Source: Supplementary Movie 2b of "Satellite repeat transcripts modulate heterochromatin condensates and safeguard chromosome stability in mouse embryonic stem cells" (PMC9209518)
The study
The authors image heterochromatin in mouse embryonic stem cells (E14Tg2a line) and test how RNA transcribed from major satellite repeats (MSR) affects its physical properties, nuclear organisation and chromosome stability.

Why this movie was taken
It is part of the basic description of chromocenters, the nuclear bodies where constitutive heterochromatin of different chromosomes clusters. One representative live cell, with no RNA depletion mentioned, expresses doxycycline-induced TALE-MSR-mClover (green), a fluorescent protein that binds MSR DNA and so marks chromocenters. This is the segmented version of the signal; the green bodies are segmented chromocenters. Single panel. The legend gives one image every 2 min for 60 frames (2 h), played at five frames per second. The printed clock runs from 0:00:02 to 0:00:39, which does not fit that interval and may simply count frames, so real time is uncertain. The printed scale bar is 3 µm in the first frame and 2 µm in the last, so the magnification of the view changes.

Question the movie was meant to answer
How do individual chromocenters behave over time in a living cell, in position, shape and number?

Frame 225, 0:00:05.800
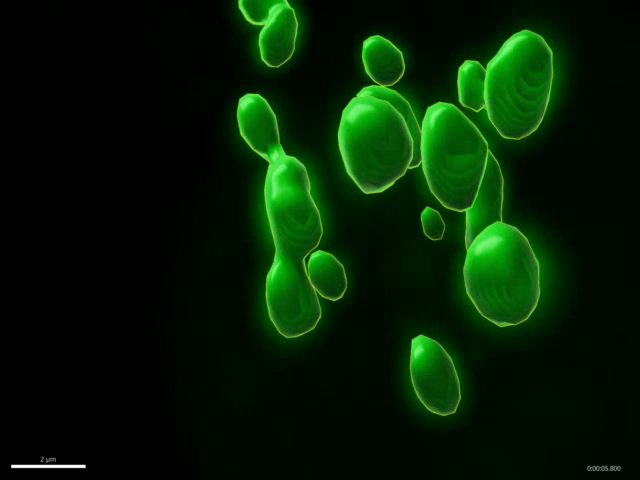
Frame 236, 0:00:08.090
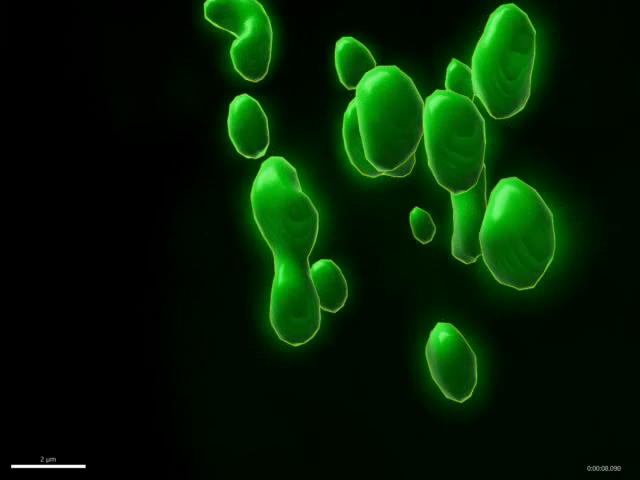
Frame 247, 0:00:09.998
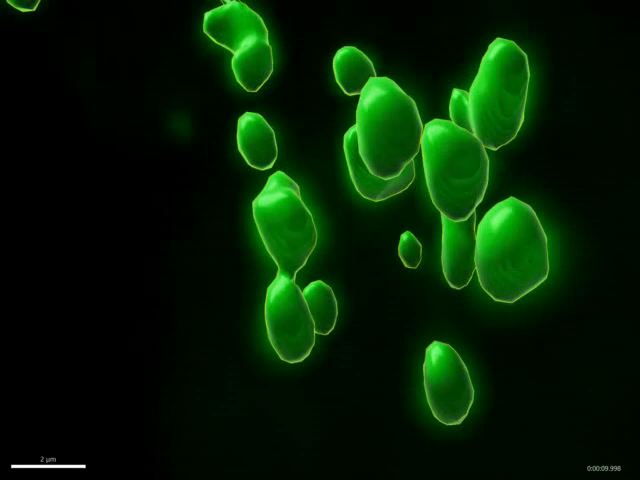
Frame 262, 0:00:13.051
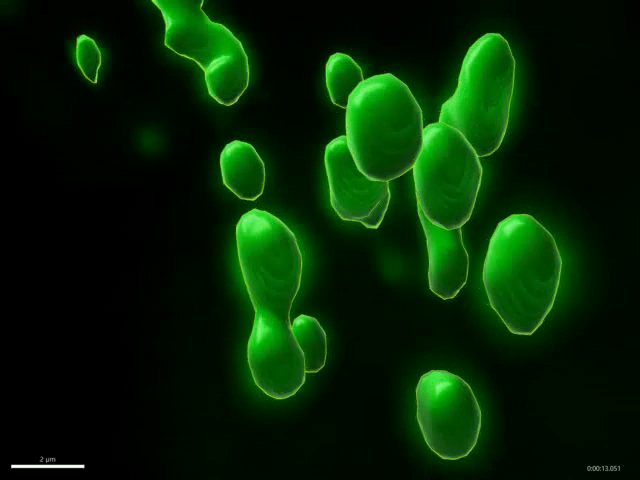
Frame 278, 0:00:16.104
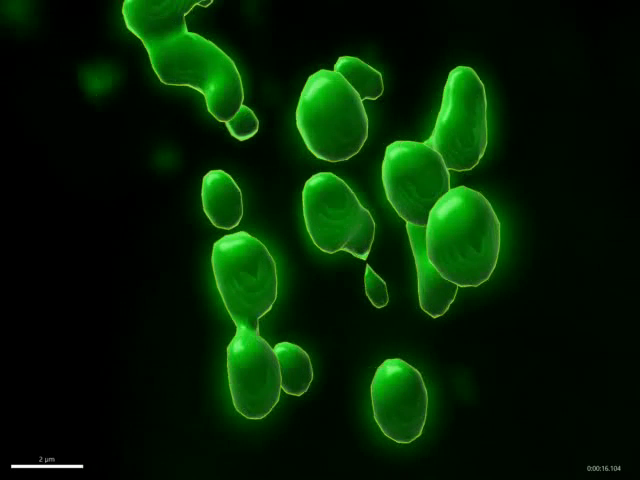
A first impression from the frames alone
Repeated trial contacts mature into one lasting coalescence. The frames show the outlines join near clock 5, break near 10 and 19, and rejoin. From about 29 to 32 the waist widens in one direction and then stays. Companion-movie values in my notes rise from about a quarter of the lower cluster's peak to 90% or more, so this is not only a segmentation switch. Inference: touching satellite clusters may have to pass a slow step, such as cross-linking or chain mixing, before they commit. Caution: most bodies share an elongation along roughly the chain's direction, so the merger may lie along the poorly resolved optical axis.

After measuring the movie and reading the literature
One chromocenter pair closes; trial contacts unproven
In one pair of heterochromatin bodies in one mouse stem cell the gap fills and stays filled as the pair shortens by about half a micrometre, but the earlier joining and parting is mostly a faint gap signal hovering near the drawing cut-off, so a slow commitment step is not shown.

The decisive tests of a slow commitment step (isotropic imaging, two-colour mixing, dwell times under RNA depletion) cannot be run here. What follows concerns one pair in one cell; 0 of 2 other cells or fields examined shows the sequence.

The outlines behave as the first reader said. The middle and lower bodies join at clock 5, part for single time points at 10 and 19, stay joined from 20, and have a wide waist from 29. In raw Movie 2a the valley between them, relative to the lower peak, goes from 0.26 to a noisy 0.49 and then averages 0.89. The lasting change is not just a rendering switch.

The trial contacts are weak. Separate and joined frames have adjoining valley levels, with scatter of about 13 grey levels and no memory between time points. Clock 19 is like its joined neighbours; clock 10 is a modest dip. I read the breaks mainly as threshold flicker, with one caveat: the upper-middle pair joins at lower grey levels, so projected brightness is not the exact cut-off.

The late filling comes with shortening: end-to-end length falls from 4.53 to 4.00 um, while the upper-middle pair keeps its distance and its gap. Two blurred blobs moved by the measured distance reproduce the averages, 0.50 and 0.87. They do not reproduce clock 29, where the gap is already 0.72 filled at 2.75 um, nor clock 39, and all 11 late points lie above the earlier valley-distance line, by about 0.30 on average. The valley also drifts upward before 28. Real bridge growth is therefore a serious rival.

Geometry limits any verdict on fusion. Bodies look elongated near vertical as the view turns at clock 2, which I infer to be the optical axis; the pair lies within 18 degrees of it, with 0.5 um sections.

The paper already presents this movie as cleavage and coalescence and counts such events; Supplementary Fig. 1 adds nothing on contacts. Chromocenter fusion and splitting is also reported in mouse oocytes; slow necks and a simulated barrier with a thin bridge are known for nucleoli. What remains is a measured gap-filling curve for one pair, and a caution, by inference, that near-threshold pairs could be counted as several events. Cross-linking or chain mixing is untested, and the commitment step is not supported.

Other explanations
Probabilities are for the main driver and sum with the best explanation to about 1.
(1) Real bridge or neck growth beyond approach, as in ordinary viscous coalescence: 25%. For: waist fills at clock 29 before shortening; +0.30 late offset; no contour between M and L late while overlapping separate bodies keep one. Against: fixed-width overlap reproduces the averages; axial blur can make the same surface.
(2) Slow commitment step after trial contacts (cross-linking or mixing): 8%. For: long plateau, bend at 25-29, one-way rise. Against: no distinct contact states, n = 1, 0 of 2 other cells, no marker of mixing.
(3) Tilt or stacking along the line of sight: 9%. For: only one view after clock 2, projected length shrinks. Against: continuous surface; bodies still about 2 um apart in projection; U-M keeps its distance, though it could tilt differently.
(4) Display scaling, zoom or fading alone: 3%. Zoom corrected by scale bar; U-M valley and distance do not change; L peak falls only 203 to 186.

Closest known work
PMC9209518 (opened, source): reversible separation and coalescence of ESC chromocenters, with this movie as the example; differs in giving no contact-then-commit sequence.
PMC10716162 (opened in passages): TALE-labelled major satellites in live mouse oocytes show chromocenter fusions and splitting; nearest independent case, same kind of body; no repeated-contact sequence found in the passages.
PMC6879204 (opened in passages): human nucleoli coalesce over hours, neck radius grows as t^1/2, correlated motion before fusion; different body.
PMC8613291 (opened in passages): simulated nucleoli with an entropic barrier of about 7 kBT and a thin-bridge transition state; the nearest idea to the proposed slow step.
PMC7163299 (abstract only): mouse fibroblast foci without hallmarks of HP1-driven liquid separation.
Left as new: only the time course of the valley in one pair (plateau, then filling), not a mechanism.

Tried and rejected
Discrete joined and separate states: not supported by valley levels or autocorrelation. A single strict projected-grey cut-off: rejected by the U-M pair. Approach alone at every time point: fails at clock 29 and 39. Global zoom or fading: not supported by U-M. First tracking pass: jumped bodies. Per-time-point Gaussian widths: too noisy. Late elongation axis: inconclusive. Line-of-sight tilt: not excluded. Repeat in the second cell and Movie 3: judged by eye, not measured. Literature searches for transient-contact chromocenter fusion found no direct match.

